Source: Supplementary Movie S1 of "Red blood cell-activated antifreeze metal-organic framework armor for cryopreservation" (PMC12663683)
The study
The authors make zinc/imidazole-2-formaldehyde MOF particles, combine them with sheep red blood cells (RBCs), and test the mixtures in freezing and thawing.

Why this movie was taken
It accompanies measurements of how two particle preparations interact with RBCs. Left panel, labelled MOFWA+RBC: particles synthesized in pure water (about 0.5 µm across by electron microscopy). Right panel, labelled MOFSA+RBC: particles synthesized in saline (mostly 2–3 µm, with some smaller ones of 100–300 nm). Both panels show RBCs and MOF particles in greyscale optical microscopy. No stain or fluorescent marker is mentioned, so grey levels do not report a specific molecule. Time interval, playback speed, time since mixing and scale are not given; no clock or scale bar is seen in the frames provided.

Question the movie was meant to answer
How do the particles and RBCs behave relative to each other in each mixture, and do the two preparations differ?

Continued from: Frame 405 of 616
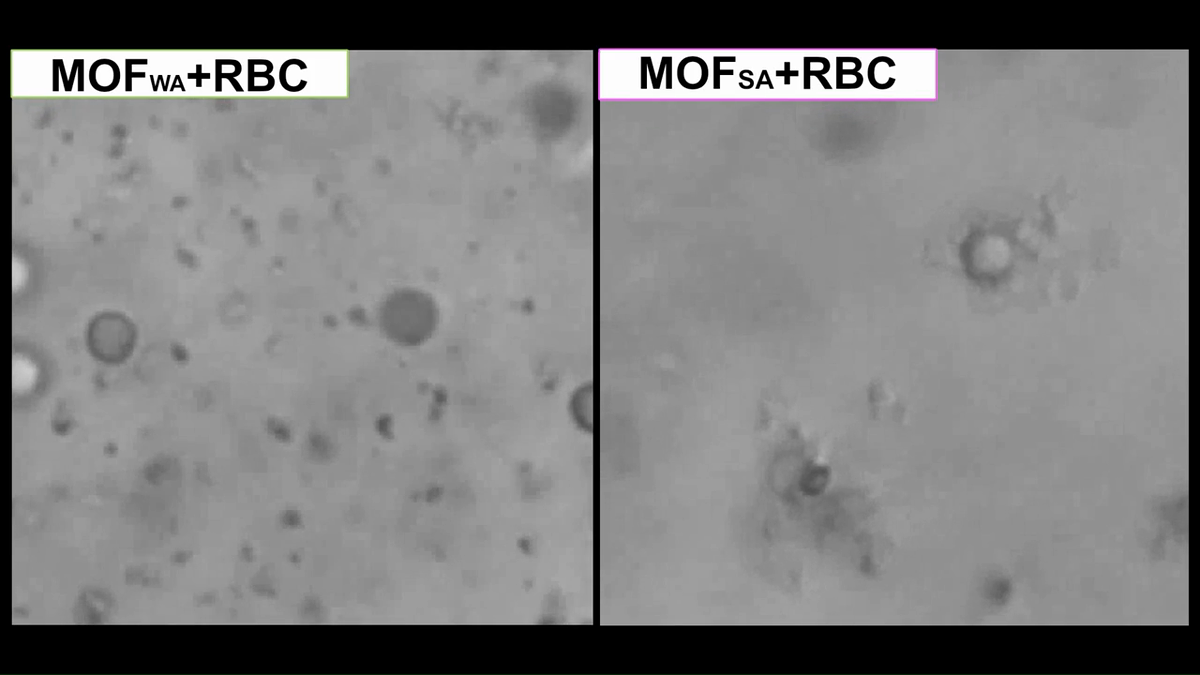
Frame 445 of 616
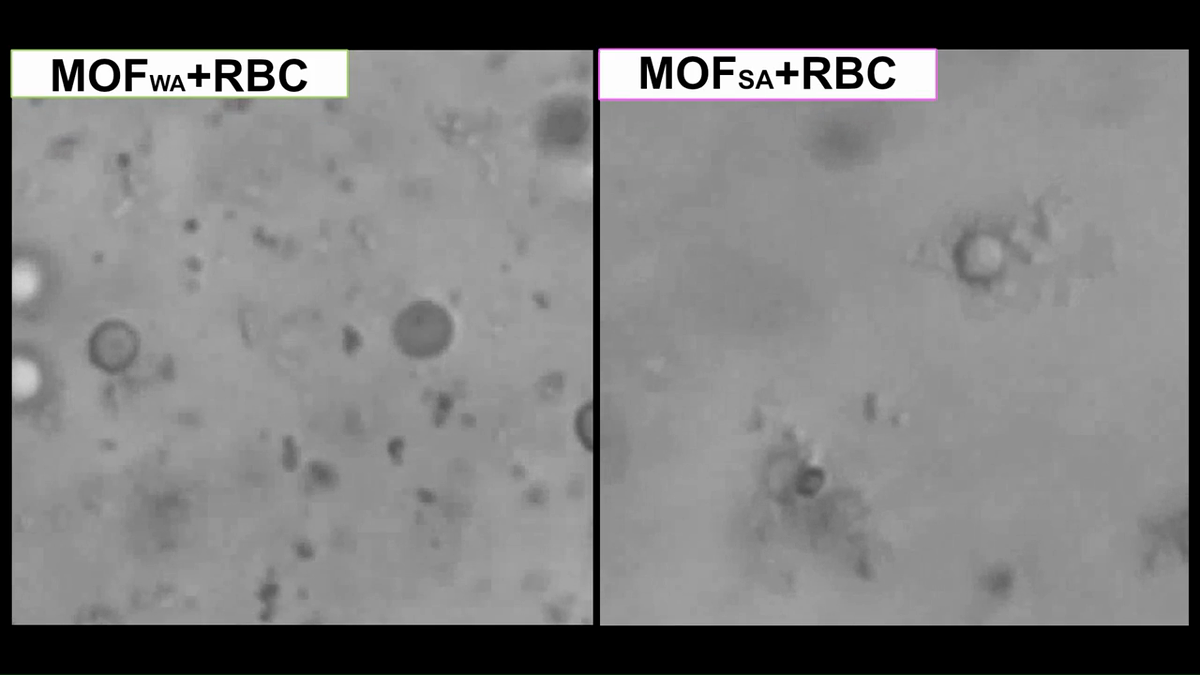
In the water-made mixture, particles next to the central red cell appear to join each other instead of the cell. The two specks left at its side close their gap, form a two-lobed pair and then turn upright as one piece. Their staying joined while rotating suggests real contact, although overlap in depth could still contribute. Meanwhile the cell drifts away down and sideways, widening the fluid gap to roughly half its diameter, so the earlier touch left no lasting tether. Below, another small group swings upright into a short rod, and scattered specks lower down gather into a compact cluster that then lengthens. Particle–particle attraction therefore probably exceeds particle–cell attraction here. Faint specks now lie below the neighbouring cell's rim, but without clear contact.

In the saline-made mixture, the probable cell and its branches again shift slightly together, farther than the lower assembly. The small fragment between them becomes more clearly a rod and a separate speck, so not every particle association there is firm.

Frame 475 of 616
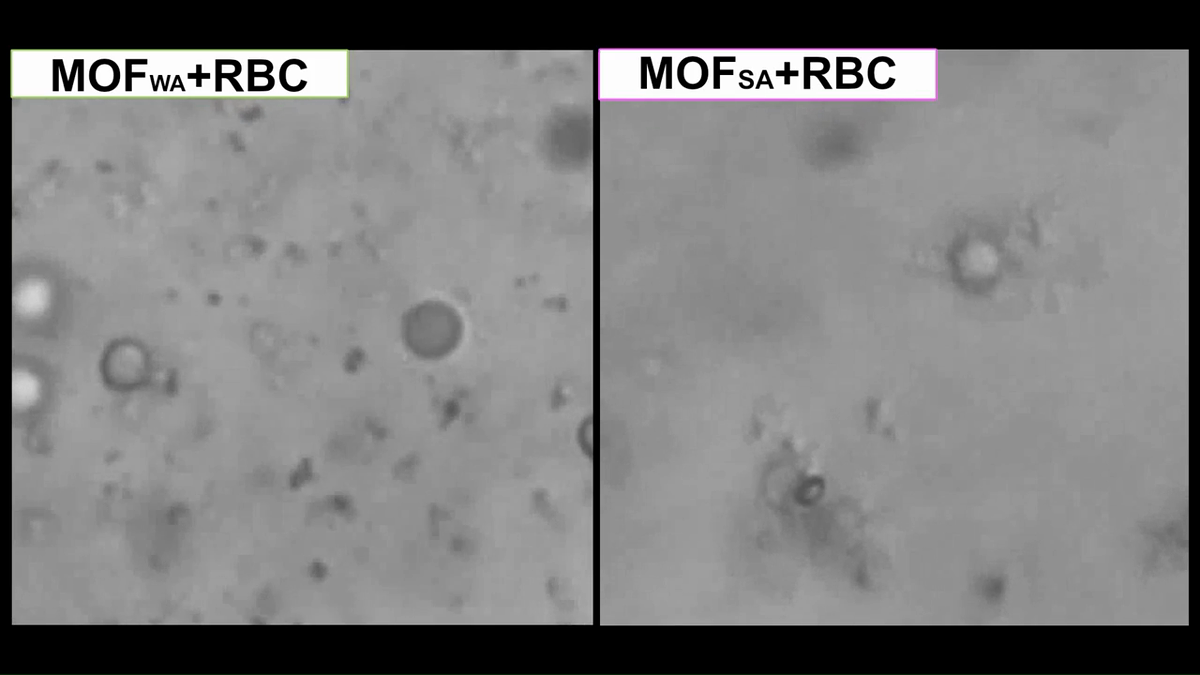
In the water-made mixture, a second red cell becomes the main contact candidate. A speck beside the neighbouring cell moves toward it early on, narrowing the gap, then drifts with it at nearly constant spacing; a faint speck now seems to bridge the remaining space. This could be weak attachment, but nearby particles drift in a similar direction, so shared flow or overlap remains possible. By contrast, the pair beside the central cell stays joined as it tilts and moves down, still separated from the cell by fluid, which supports particle–particle binding. The lower cluster shortens and fades, probably as it leaves focus.

In the saline-made mixture, the probable cell and its branches again shift slightly as a unit. The dark lobe below shows a sharper, oval pale middle. At about half the cell's width, it fits a tilting 2–3 µm particle better than a second cell; the paler rounded outline beside it remains the likelier cell. The fragment's rod and speck lie closer together again, so their earlier separation may partly have been rotation.

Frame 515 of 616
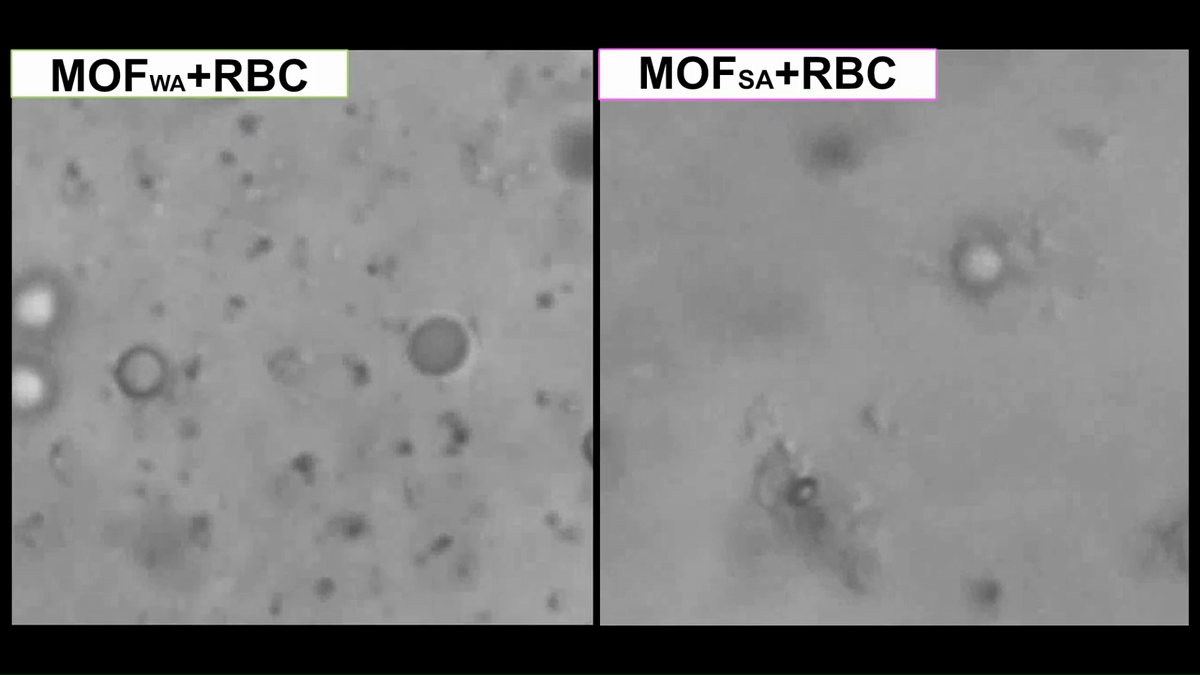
In the water-made mixture, particles remain bound to one another while staying mostly free of the red cells. The pair near the central cell tilts through upright to the opposite slant without separating, as a joined pair tumbling in fluid would. A faint loop of particles narrows to a rod and reopens, probably a curved chain seen edge-on and then face-on. The neighbouring cell's candidate makes no progress: its speck still drifts alongside but swings around the cell's side, the gap opens slightly and then returns to about its earlier width, and the faint bridge is no longer seen. That leaves shared flow as likely as a tether. A small point appears briefly at the central cell's rim, then specks lie just beyond it, suggesting another short contact or overlap.

In the saline-made mixture, the probable cell and its branches hardly move and keep their arrangement, though they blur slightly. The lower assembly drifts a little the opposite way, modestly supporting cohesion. The pale outline beside its dark lobe sharpens and looks more angular; this could be a deformed cell or a large particle.

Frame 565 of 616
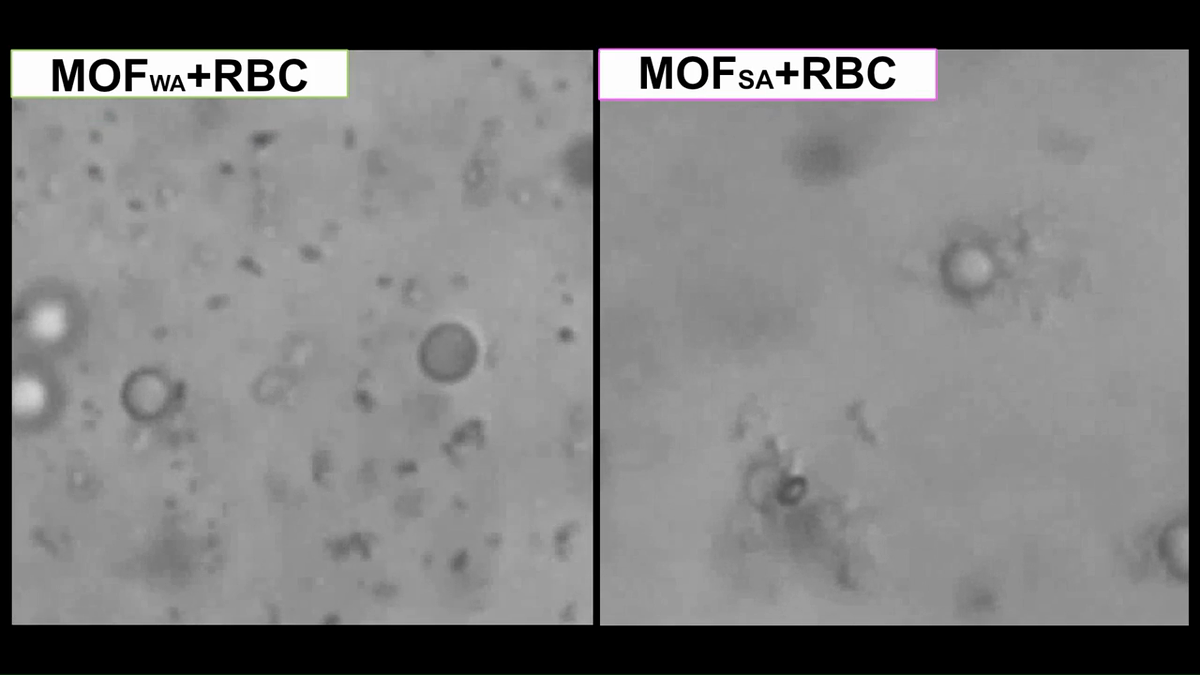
In the water-made mixture, the neighbouring red cell gains its most convincing particle contact so far. The speck beside it closes the gap early on, stays against the rim as the cell drifts, then turns to lie flush with it as a dark thickening. Weak adhesion now looks plausible, although depth overlap remains possible and earlier contacts let go. The central cell drifts with no particle clearly touching its rim. The particle loop unfolds into a longer, two-lobed chain, consistent with a flexible, joined cluster rotating.

In the saline-made mixture, the probable cell and its branches shift sideways together, and both look sharper, probably from refocusing. The lower assembly drifts similarly, so this adds little proof of adhesion. At the field edge, however, a granular mass that had been only partly in view moves in far enough to reveal a rounded, dark-rimmed body behind its granules, probably another particle-associated cell. The pale outline beside the dark lobe now looks rounder, making a cell there more plausible.

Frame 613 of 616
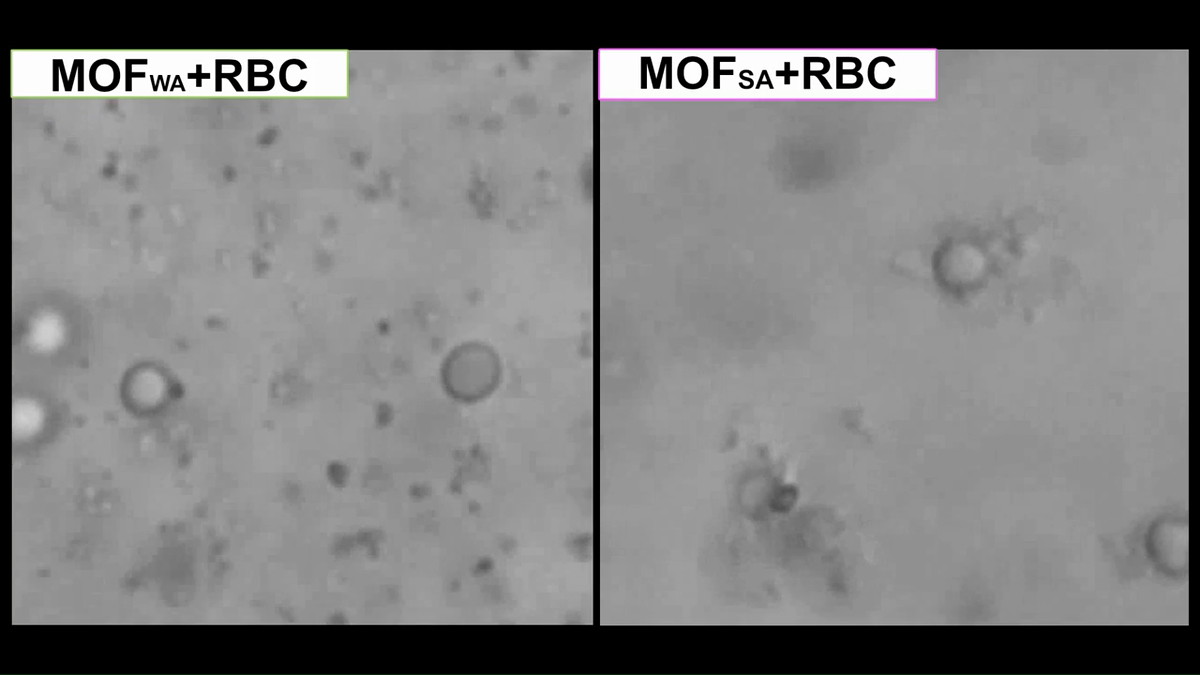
In the water-made mixture, the neighbouring red cell keeps its particle, making weak adhesion the best reading for this one contact. The flush thickening fades, points outward, then becomes a compact dot still touching the rim, as a small elongated particle pivoting on the membrane would look. The cell itself barely moves, but it keeps the dot while one adjacent cell slides downward and nearby specks rearrange. Overlap in depth is now less likely, though not excluded. The central cell drifts about half its width with a clean rim, so such contact remains the exception.

In the saline-made mixture, the probable cell and its branches shift slightly sideways and upward, while the lower assembly goes sideways and slightly down. The edge cell moves further into view with its granules following, supporting a second particle-associated cell.

Overall, saline-made particles appear to hold to cells as clusters, whereas water-made ones mostly stay free or join each other. Only a few cells are seen, the bond is unidentified, and no rupture is evident.

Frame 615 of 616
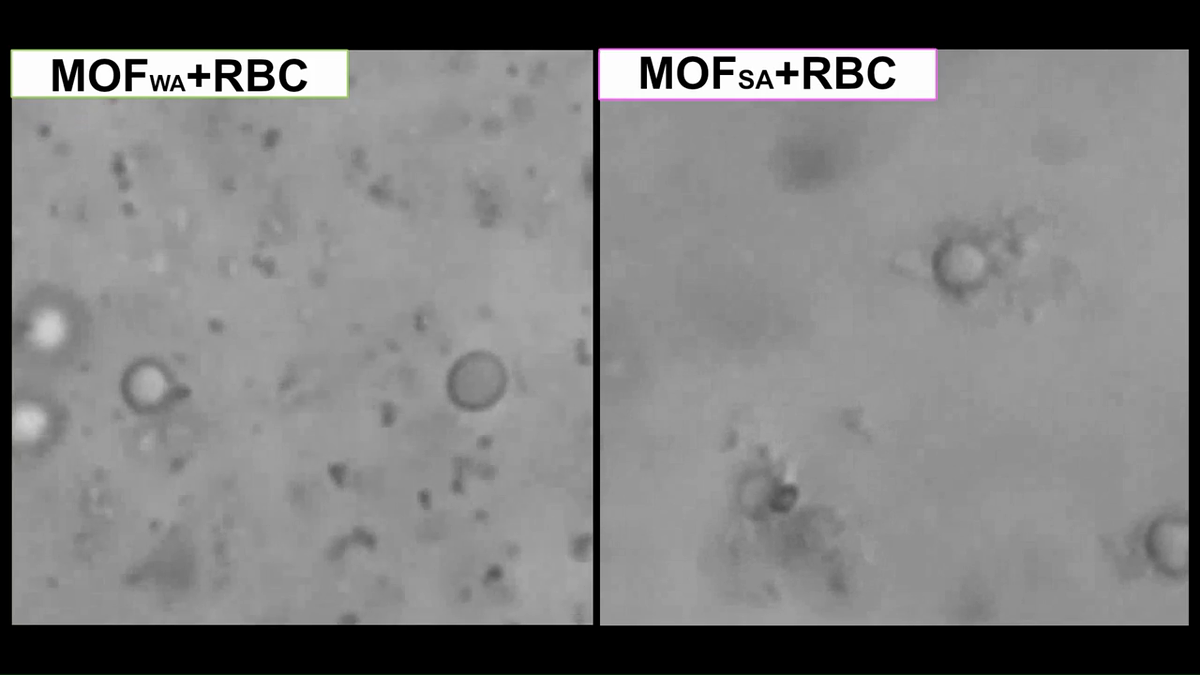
In the water-made mixture, the one persistent particle contact survives to the end. The particle on the neighbouring red cell turns from a compact dot into a short rod pointing outward, its base still at the rim, while the cell hardly moves. It probably pivots on a small point of contact, since a broad bond would restrict such swinging, though a second particle coming into line could look similar. The central cell drifts down and sideways by about a fifth of its width, its rim still clean. The curved chain below it changes its bend without breaking up, as a joined cluster jostled by thermal motion would.

In the saline-made mixture, the same image is still being shown, so the stillness of the cells, the lower assembly and the loose fragment says nothing about adhesion; that case rests on the earlier shared motion.

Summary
Red cells in suspension drift with the fluid, and particles travel with them only if held. With no clock, I give frame numbers; each panel shows a new image only about once every ten frames, so quick events between images are lost. In the water-made mixture, the central cell drifted about four of its own widths (frames 1–615) while its particle neighbours turned over. Particles were no more common around it than at random places in the same field. A lobe touched its rim at frame 365 and was free by 405. Particles joined each other more durably: a pair formed by 445 and tumbled as one until at least 515. A neighbouring cell gained a lasting contact by 565, which pivoted but held to 615.

In the saline-made mixture, granular branches already surrounded a probable cell at frame 1. They kept their places as it drifted about two and a half of its own widths, the upper branch staying within about a tenth of its starting distance. A loose fragment beside the lower assembly wandered by almost a cell width relative to it, so material there can move freely when unattached. A rounded outline in the lower assembly (faint from 245, clearer later) and a granule-bearing body at the field edge (565–615) are probably further cells with particles. A granular chain with no clear cell (frames 1–155) suggests the particles also clump by themselves. Attachment itself was never filmed forming there. No rupture was evident, and abrupt brightness changes probably reflect focus.

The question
The movie answers partly. The preparations do differ in the fields shown: saline-made particles stay with cells as clusters, whereas water-made particles mostly move independently or join each other, with contacts on cells rare. The strongest saline evidence is the steady cell–branch spacing over the whole movie, set against the wandering fragment; frame 245 shows it best in a single step, when the cell and branches moved about three times as far sideways as the lower assembly. For the water-made mixture, frames 365–405 show a failed contact and 565–615 a lasting one. Adhesion remains an inference, because flow and depth overlap can mimic it. Only a few cells are seen, particle dose and time since mixing are unknown, and the movie cannot identify the bond or show whether it protects cells during freezing.

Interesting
1. The clearly resolved cells in the water-made mixture stay nearly round as they drift, with no clear edge-on view. They may have become spherical, through swelling or membrane change, or may simply lie flat. Low confidence. Measure osmolarity, and image particle-free controls in three dimensions.

2. The single lasting contact in the water-made mixture pivots (frames 565–615), suggesting a small attachment point rather than broad binding. Moderate confidence in the contact, low in its geometry. Track labelled particles at high speed, pull them with optical tweezers, and vary salt, zinc chelation or surface sialic acid; in other work, stripping sialic acid-bearing proteins from mouse red cells reduced the adsorption of a different, polymer nanoparticle [PMC12047439].

3. Saline-made granules project as branches rather than forming an even coat, and a similar chain lies apart from any clear cell. Cells may capture pre-formed aggregates, or a few bound particles may recruit others; salt screening could promote clumping. The cell-free chain leans toward the first. Moderate confidence in the patchiness, low in the cause. Film from the moment of mixing, measure particle size without cells, and swap the suspending fluids to separate synthesis effects from medium effects.

